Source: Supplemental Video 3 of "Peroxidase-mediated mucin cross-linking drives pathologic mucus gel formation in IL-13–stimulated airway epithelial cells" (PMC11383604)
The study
The authors grow primary human airway (tracheal) epithelial cells at air-liquid interface and use a magnetic microwire rheometer to measure, in place, the mechanical properties of the mucus the cells secrete, with and without the cytokine IL-13.

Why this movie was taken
It is a representative creep compliance test on mucus from IL-13-stimulated cells. The view is a single bright-field panel (20x objective, no fluorescent marker). The dark horizontal bar is one end of a magnetic microwire (about 25 µm in diameter, 5.3 mm long) resting on the mucus above the cell layer. Cilia beating was temporarily inhibited with cinnamaldehyde. Electromagnetic coils (2.5 A, about 460 nN) pull the wire along its long axis: by protocol, force is on for 10 s and off for 20 s, twice in about 1 min, with an image every 500 ms. The legend says a dashed bar marks the wire's initial position; it is not evident in the first and last frames. No clock or scale bar is visible in those frames.

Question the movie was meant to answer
How does the wire on this mucus move while the force is on, and what does it do after the force is turned off?

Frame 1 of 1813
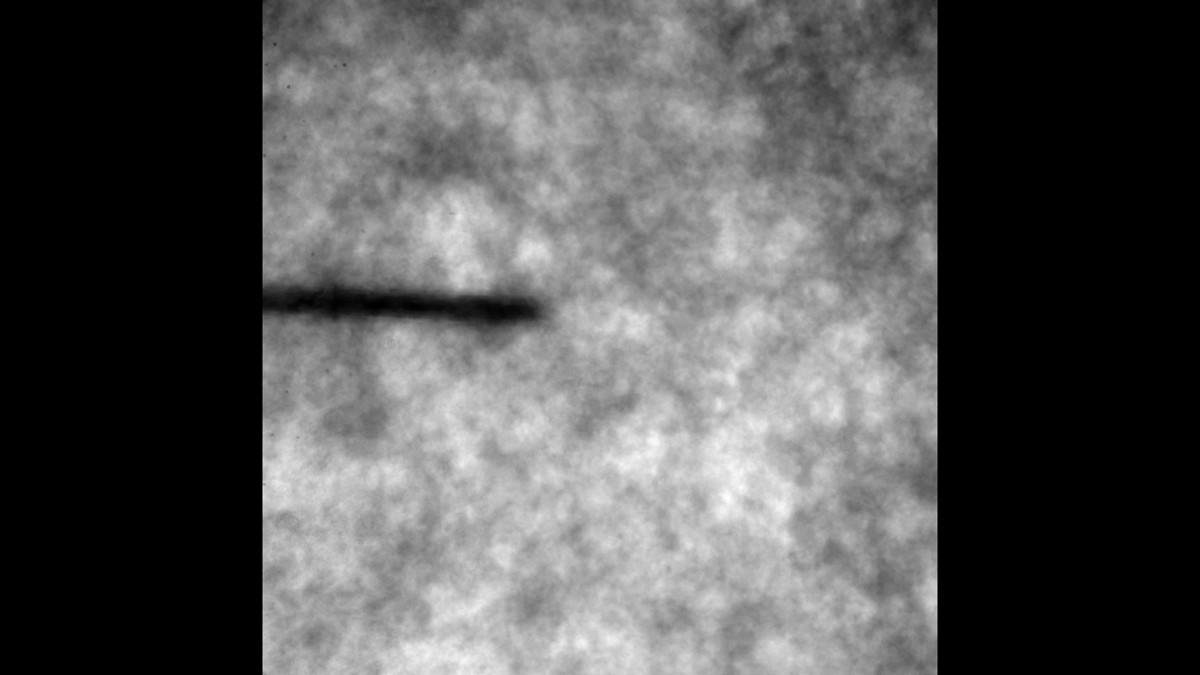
Human airway epithelial cells grown at air-liquid interface form a sheet of ciliated and secretory cells that coats itself in mucus, a hydrated network of very long mucin polymers. Normally, beating cilia carry this gel along, so it must be elastic enough to move as a layer yet fluid enough to be cleared. In other work, IL-13 drives secretory cells toward a goblet state rich in MUC5AC, and the resulting mucus can be stiffer and bind more tightly to the epithelium.

The microwire tests that gel in place. Pulled along its axis, it shears the mucus around it: elastic stretching of the network should show as movement recovered after release, whereas viscous flow or rearranged mucin contacts should leave lasting displacement. Cinnamaldehyde halts the cilia so that their transport does not add to the wire's motion.

Here the mucus holds the wire nearly horizontal, with one tip in view and the rest extending outside the field. The mottled background probably comes from the cell sheet and mucus, but without a label the mucin network, cell types and cilia cannot be identified. The mucus is presumably at its starting, unloaded state; one frame cannot confirm that the force is off or that the cilia are still.

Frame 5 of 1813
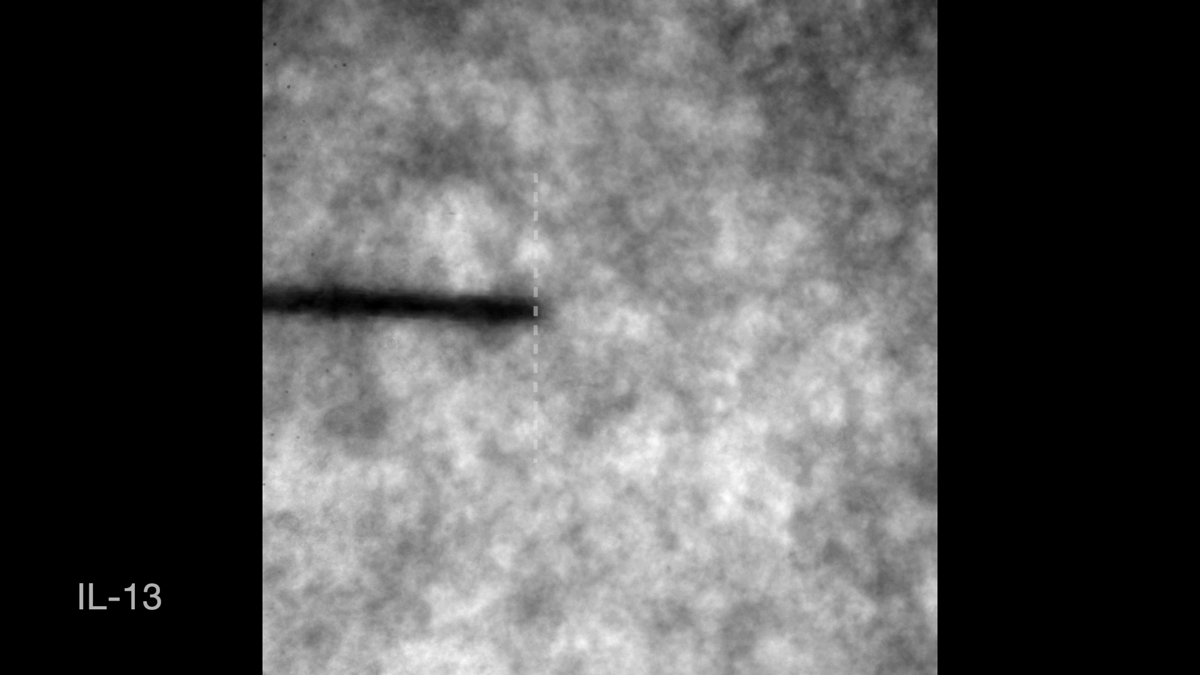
The mucus still holds the microwire in its starting position, with no sign yet of strain: the tip and the mottled cell and mucus texture around it are unchanged. The added label identifies this as mucus from IL-13-stimulated cells, and the dashed line marks the initial tip position, just inside its blurred edge. Any stretch or flow of the mucin network should show as displacement from that line, and elastic recoil as a return toward it.

This stillness says little about the mucus or the cilia. With an image every 500 ms, about a minute of testing would give only about 120 images, so these few frames out of 1813 may well repeat a single exposure. They therefore cannot show whether the gel is resisting a load, or confirm that cinnamaldehyde has stopped ciliary beating. The mucus is most simply read as being at its pre-pull baseline.

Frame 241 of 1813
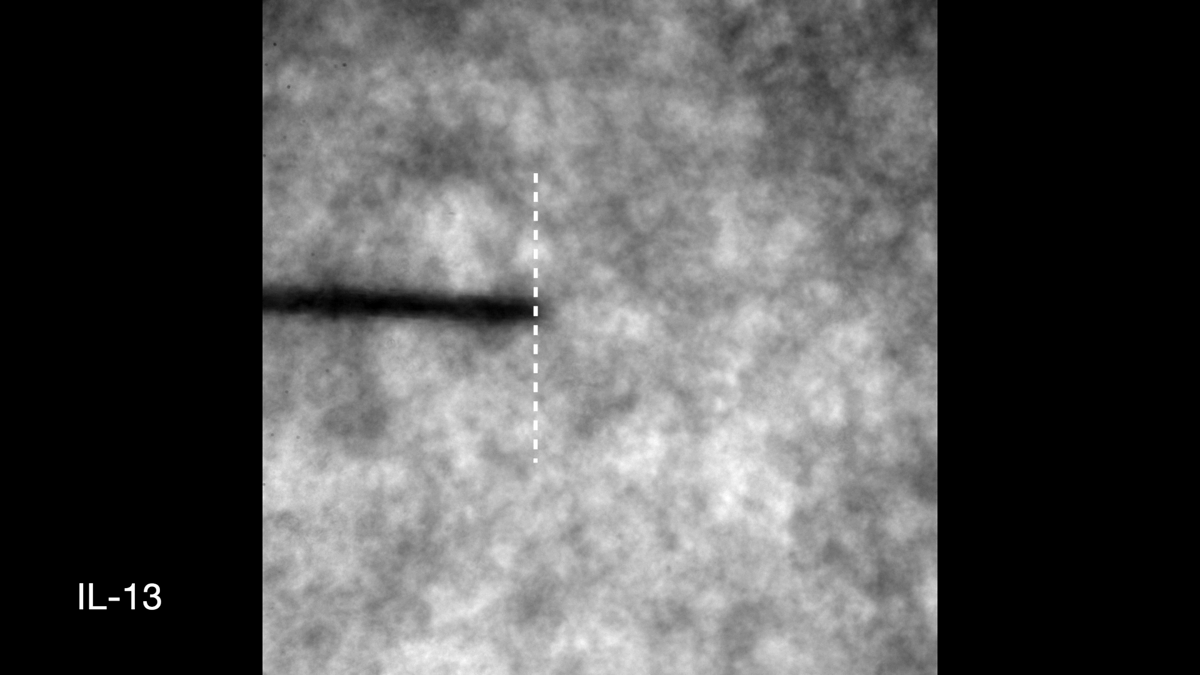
The mucus still shows no measurable deformation. The wire tip stays at the line marking its start to within a fraction of a µm, and the texture of the gel and cell layer beneath keeps the same pattern throughout. With no movement under way, neither stretching of the mucin network nor its recoil can be judged yet.

This stillness is real rather than one held image: a fresh exposure arrives about every 15 frames. At the stated 500 ms per image, the movie therefore runs at the pace of the test, and about 8 s have passed. The wire does not drift, as it might if the mucus were flowing or beating cilia were carrying it along. That fits cilia stopped by cinnamaldehyde, although the cells are too blurred and the images too far apart to show the arrest directly. Nothing here marks when the coils switch on, but a gel with no detectable strain is most simply at its resting baseline.

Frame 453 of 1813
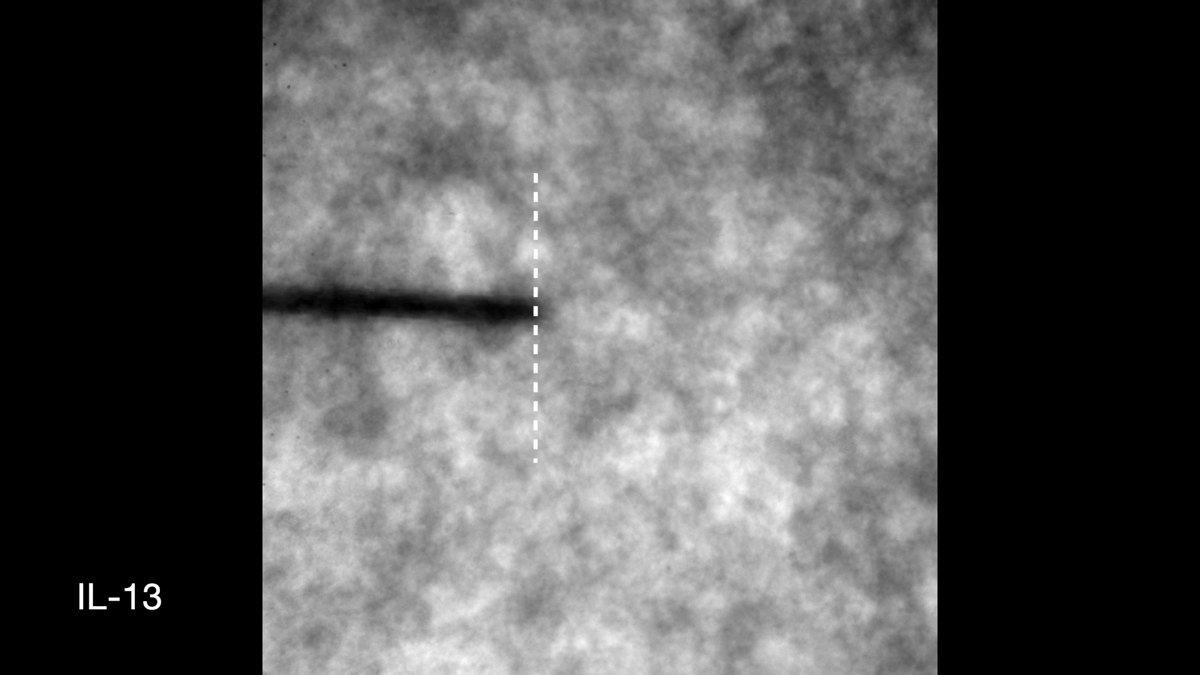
The IL-13 mucus has still not deformed. Throughout the interval the wire tip keeps its position at the start line to within about 0.2 µm, scaled to the 25 µm wire, and the texture of the gel and cell layer beneath stays in register, so the network shows neither creep nor recoil.

About 15 s of the roughly 1 min test have now passed. If the cycle had opened with its 10 s pull, the gel would have had to hold the wire with almost no strain. A pull of 460 nN spread along 5.3 mm of wire amounts to only a few pascals of shear stress, so a very stiff, well-anchored mucin gel might do that, but mucus that is still unloaded is the simpler reading. The steady hold also shows that the wire is not sinking, drifting or being carried, which gives a clean baseline for judging any later stretch.

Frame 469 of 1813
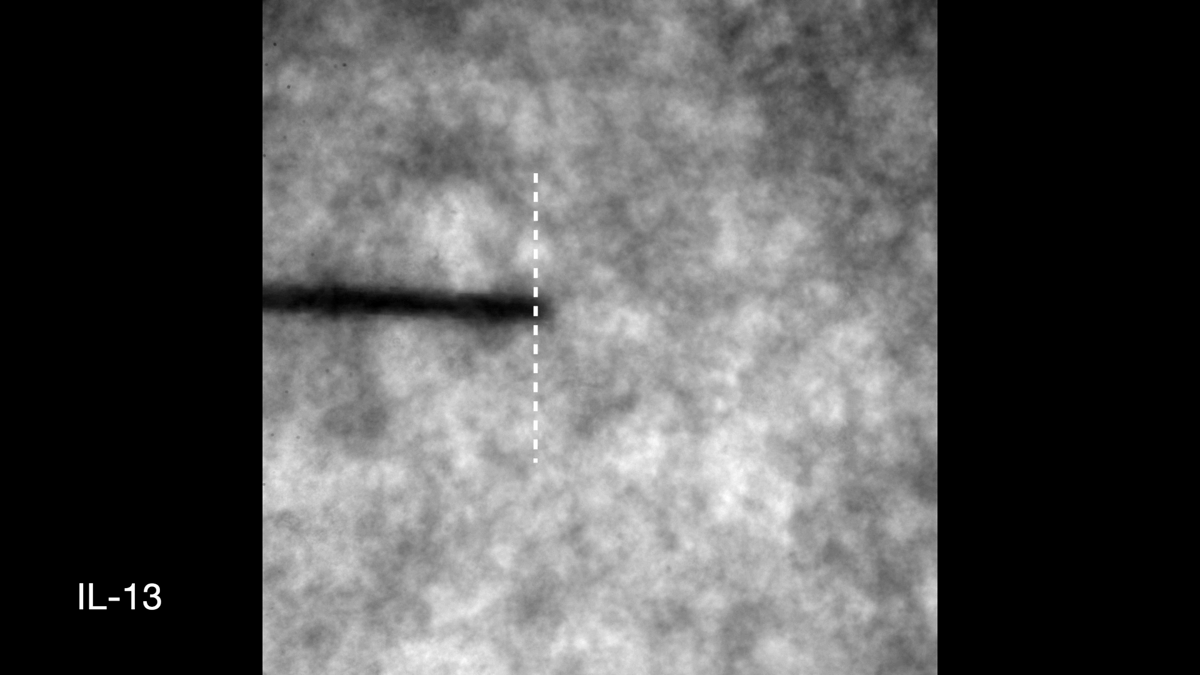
The IL-13 mucus has begun to yield: the wire's tip has advanced along its axis past the start line, by roughly 3 to 6 µm judged against its 25 µm width, with the spread coming from its blurred edge. The coils have most likely just switched on, dragging the wire and shearing the mucin network that grips it. The wire also shifts sideways by nearly 2 µm, so the net pull is probably not perfectly axial. The surrounding texture stays in register, so this is the wire moving relative to the cell layer rather than the whole field drifting.

The step happens between two successive images, within about 0.5 s. So quick a response would suit stretching of the network, but flow or slip at the wire's surface could start the same way. Creep under continued force and recoil after release will tell them apart.

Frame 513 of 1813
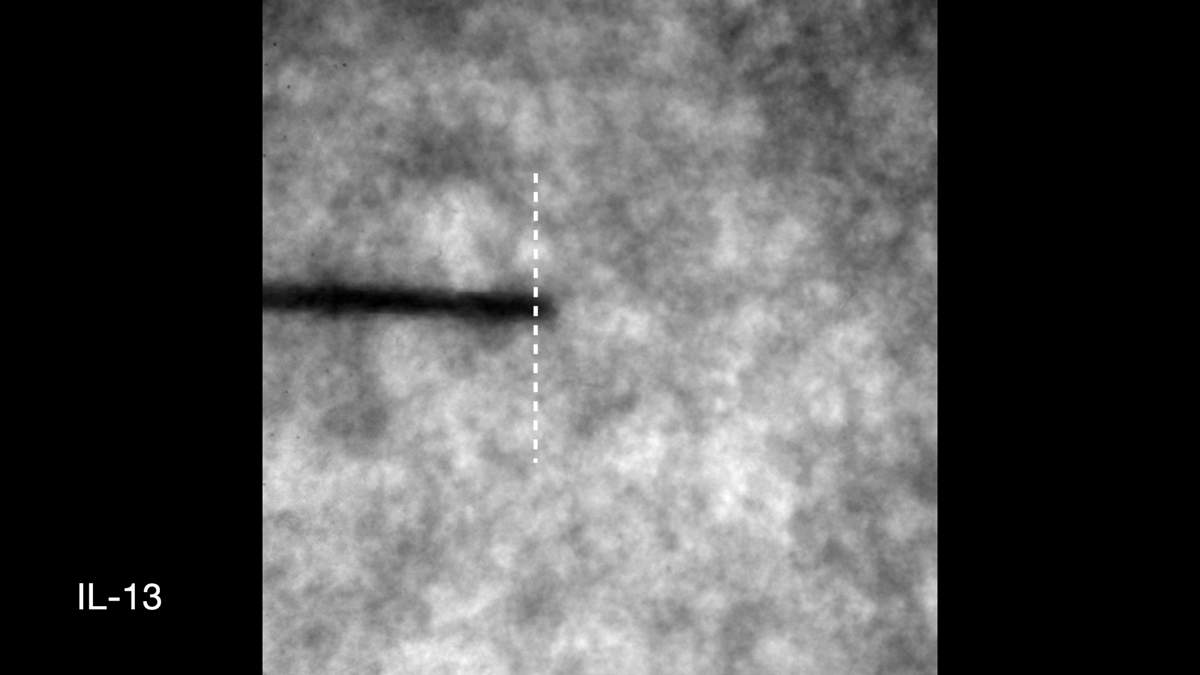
The IL-13 mucus is now creeping: after its quick first yield it keeps giving way, but more slowly. The wire tip edges further past the start line, by only about 2 to 4 µm over roughly 1.5 s at the assumed pace, compared with the initial step of similar size in about 0.5 s. The continued forward motion suggests the pull is still on.

A fast step followed by slow creep is what a viscoelastic gel does. The mucin network probably stretches first, then yields further as chains slide past one another, crosslinks rearrange and fluid drags through the mesh. A purely viscous fluid under constant force would instead let the wire travel at a steady speed. The slow part could still be delayed elastic stretch, irreversible flow or slip along the wire, and only release can sort these out. The cell-layer texture beneath stays in place, so any shear is probably confined to the mucus around the wire.

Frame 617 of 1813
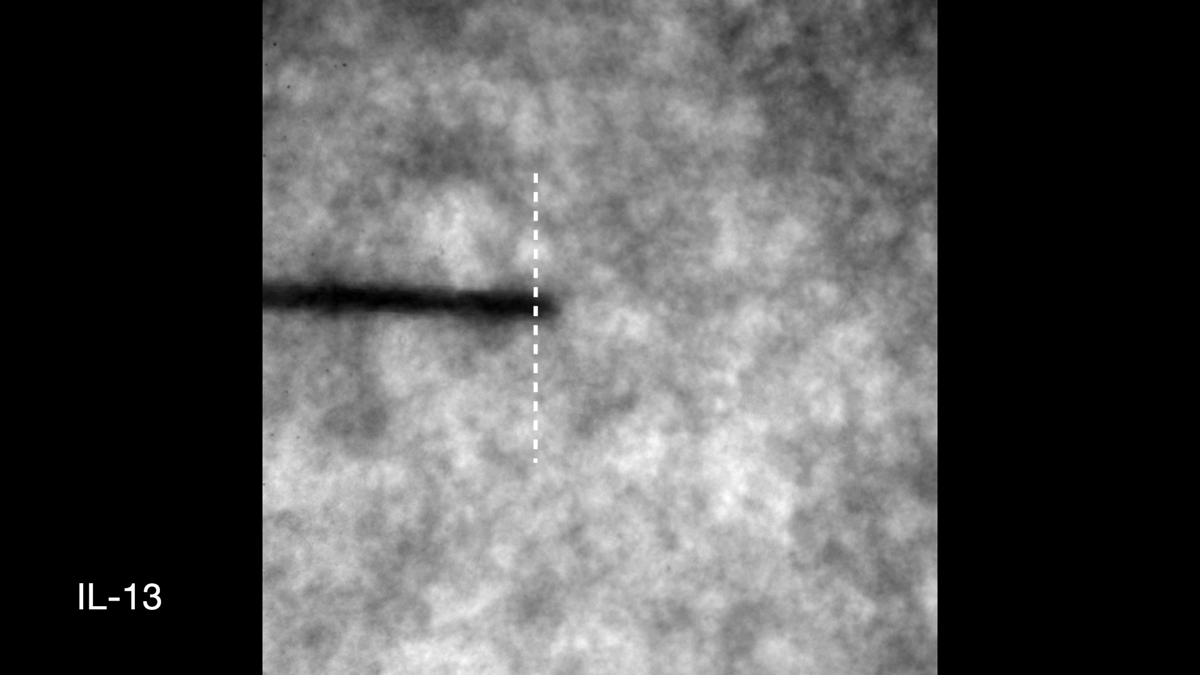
The IL-13 mucus is still giving way, but its creep has slowed. The wire tip gains nearly 3 µm over roughly 3.5 s, about 0.8 µm/s against about 2 µm/s in the preceding interval. It advances image by image without slipping back, so the magnetic pull is probably still on, about 5 s into its 10 s.

Slowing under presumably constant force means the gel's resistance is building: as the mucin network stretches, it probably carries more of the load elastically and leaves less to drive fluid and chains past one another. This favors delayed elastic stretch as a large part of the creep and weakens the case for free slip along the wire, which would not by itself slow the motion this way. A residual flow could still hide in the slow advance. The cell-layer texture remains in place, so the epithelium shows no visible drag.

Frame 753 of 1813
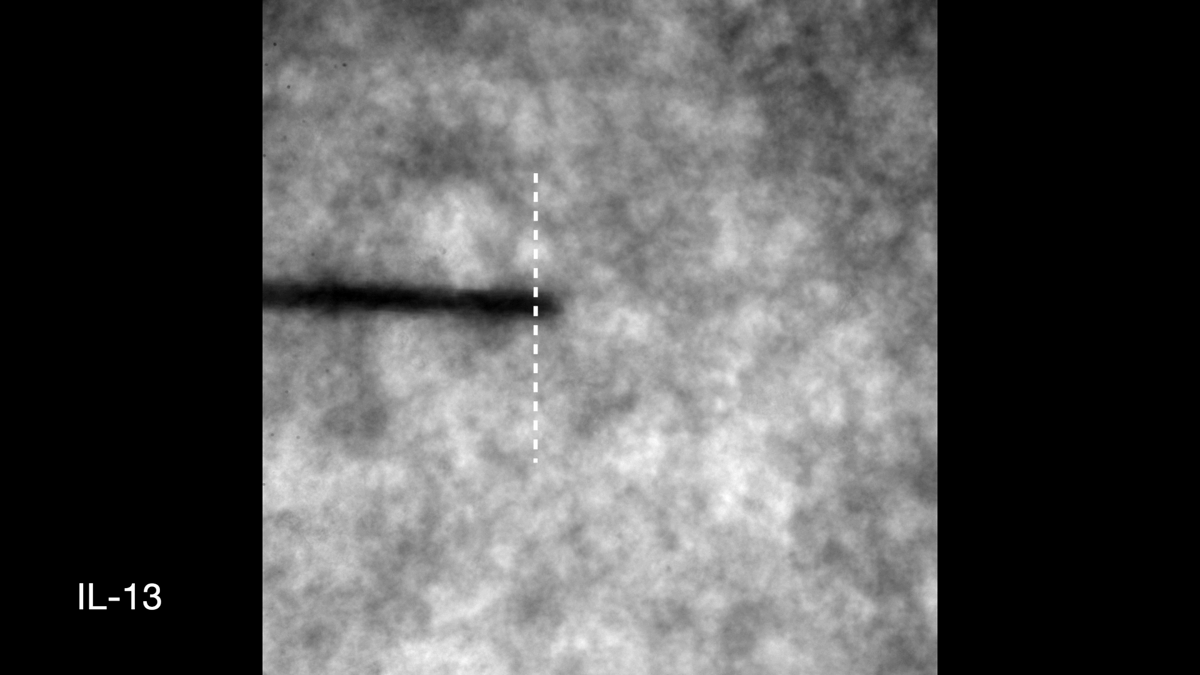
The IL-13 mucus is still creeping under the pull, slowly and without reaching a plateau. The wire tip gains another 2 µm or so over roughly 4.5 s, about 0.4 to 0.5 µm/s against 0.8 µm/s in the preceding interval, and keeps advancing at close to that rate in the last few seconds. About 9.5 s have passed since onset, so the 10 s pull is probably about to end.

Most of the total advance, about 10 to 14 µm, came in the first few seconds. The stretched mucin network, held by entanglements and crosslinks, therefore probably balances most of the magnetic pull. The nearly steady remainder could be viscous flow, as chains slide and bonds rearrange, or elastic stretch too slow to finish within the pull. Flow at this rate throughout the pull would leave about 4 to 5 µm unrecovered, whereas slow elastic stretch should reverse after release. No recoil is visible yet.

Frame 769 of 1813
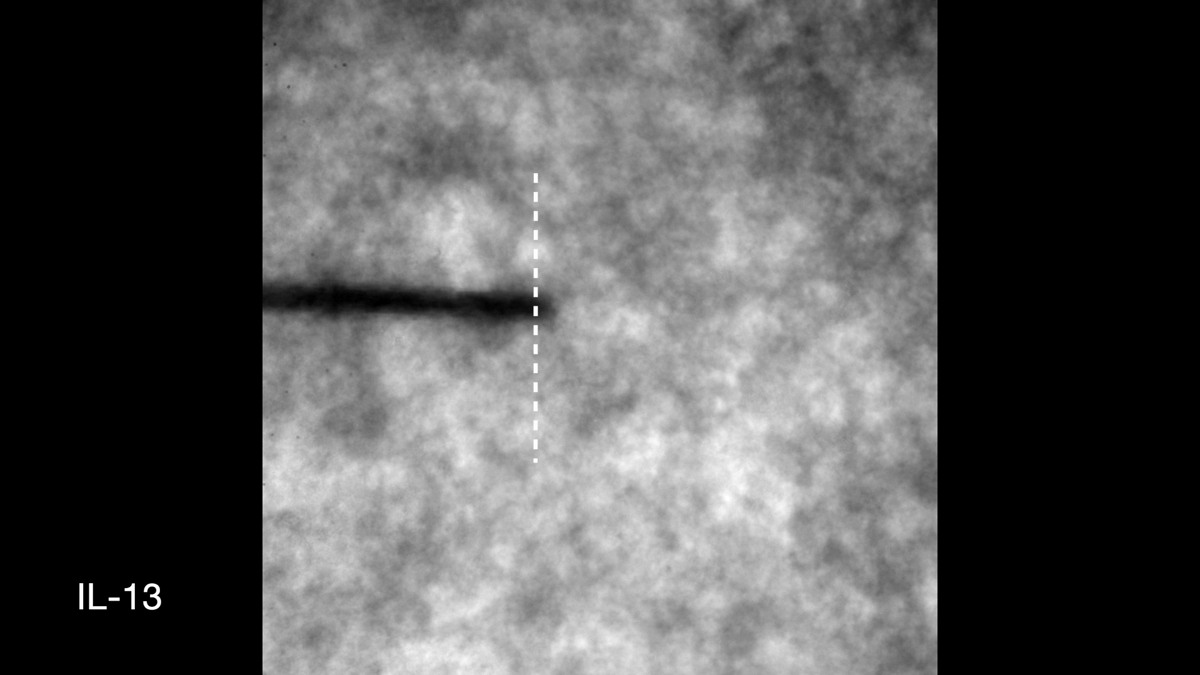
The IL-13 mucus is now recoiling: the coils have most likely just switched off, and the stretched mucin network is pulling the wire back. Within about 0.5 s at the assumed pace, the tip retreats roughly 4 to 6 µm toward the start line, while the cell-layer texture stays put. The wire also shifts slightly sideways, perhaps because the pull was not perfectly axial.

The reversal comes about 10 s after onset, matching the programmed pull and supporting the assumed pace. The recoil is about as large and fast as the first forward step, as expected if both are the prompt elastic response of the same network. Stored strain must be driving it, since a purely viscous fluid would simply stop.

The wire is still clearly past its start. The remaining displacement, perhaps half or more of the advance, could be delayed elastic strain still to unwind or permanent flow and rearranged mucin contacts; the rest period should tell which.

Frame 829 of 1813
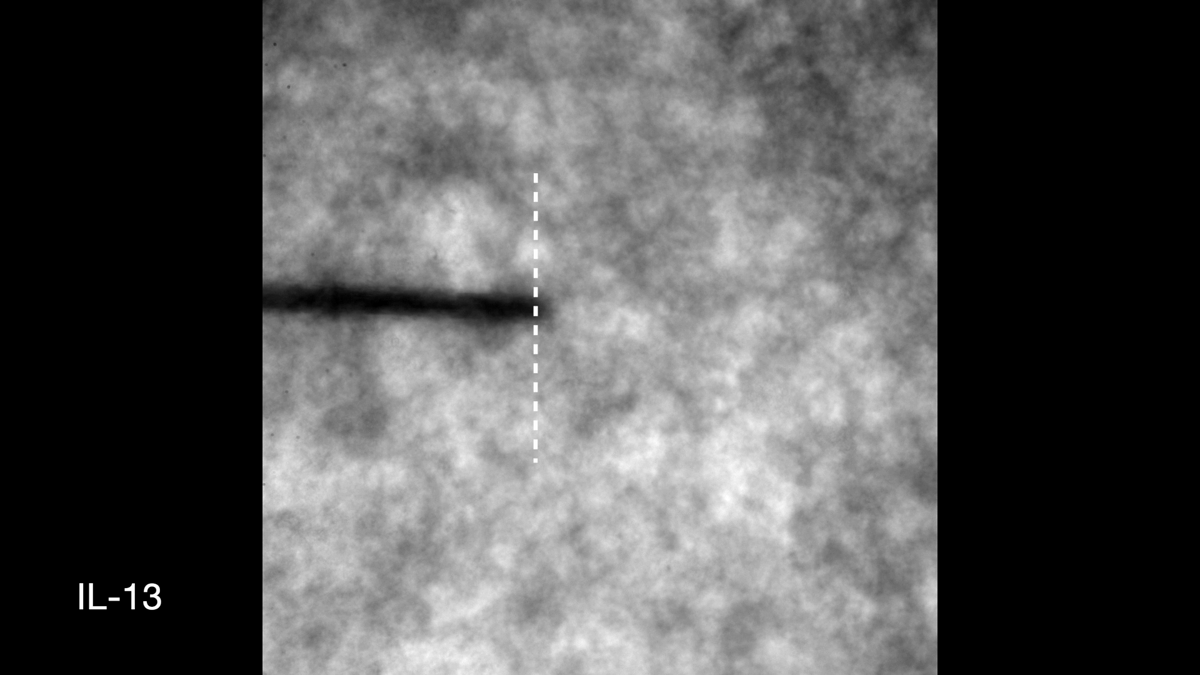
The mucus keeps pulling the wire back, but more slowly than in its first snap. Over about 2 s the tip returns another 3.5 to 4 µm toward the start line, with the gain shrinking from image to image, against 5 to 6 µm in the first half second. The cell-layer texture stays in place.

This roughly mirrors the slow creep that followed the first forward step, so much of that creep was delayed elastic strain rather than permanent flow. The stretched mucin network is probably still pulling, but its recoil is held back by fluid draining through the mesh, chains sliding past one another and drag on the wire. With the magnetic force presumably off, stored elastic strain remains the simplest driver.

The tip is still past its original position by about 2 to 5 µm. Most of the rest period lies ahead, so whether this remainder is slow recovery or lasting rearrangement is still open.

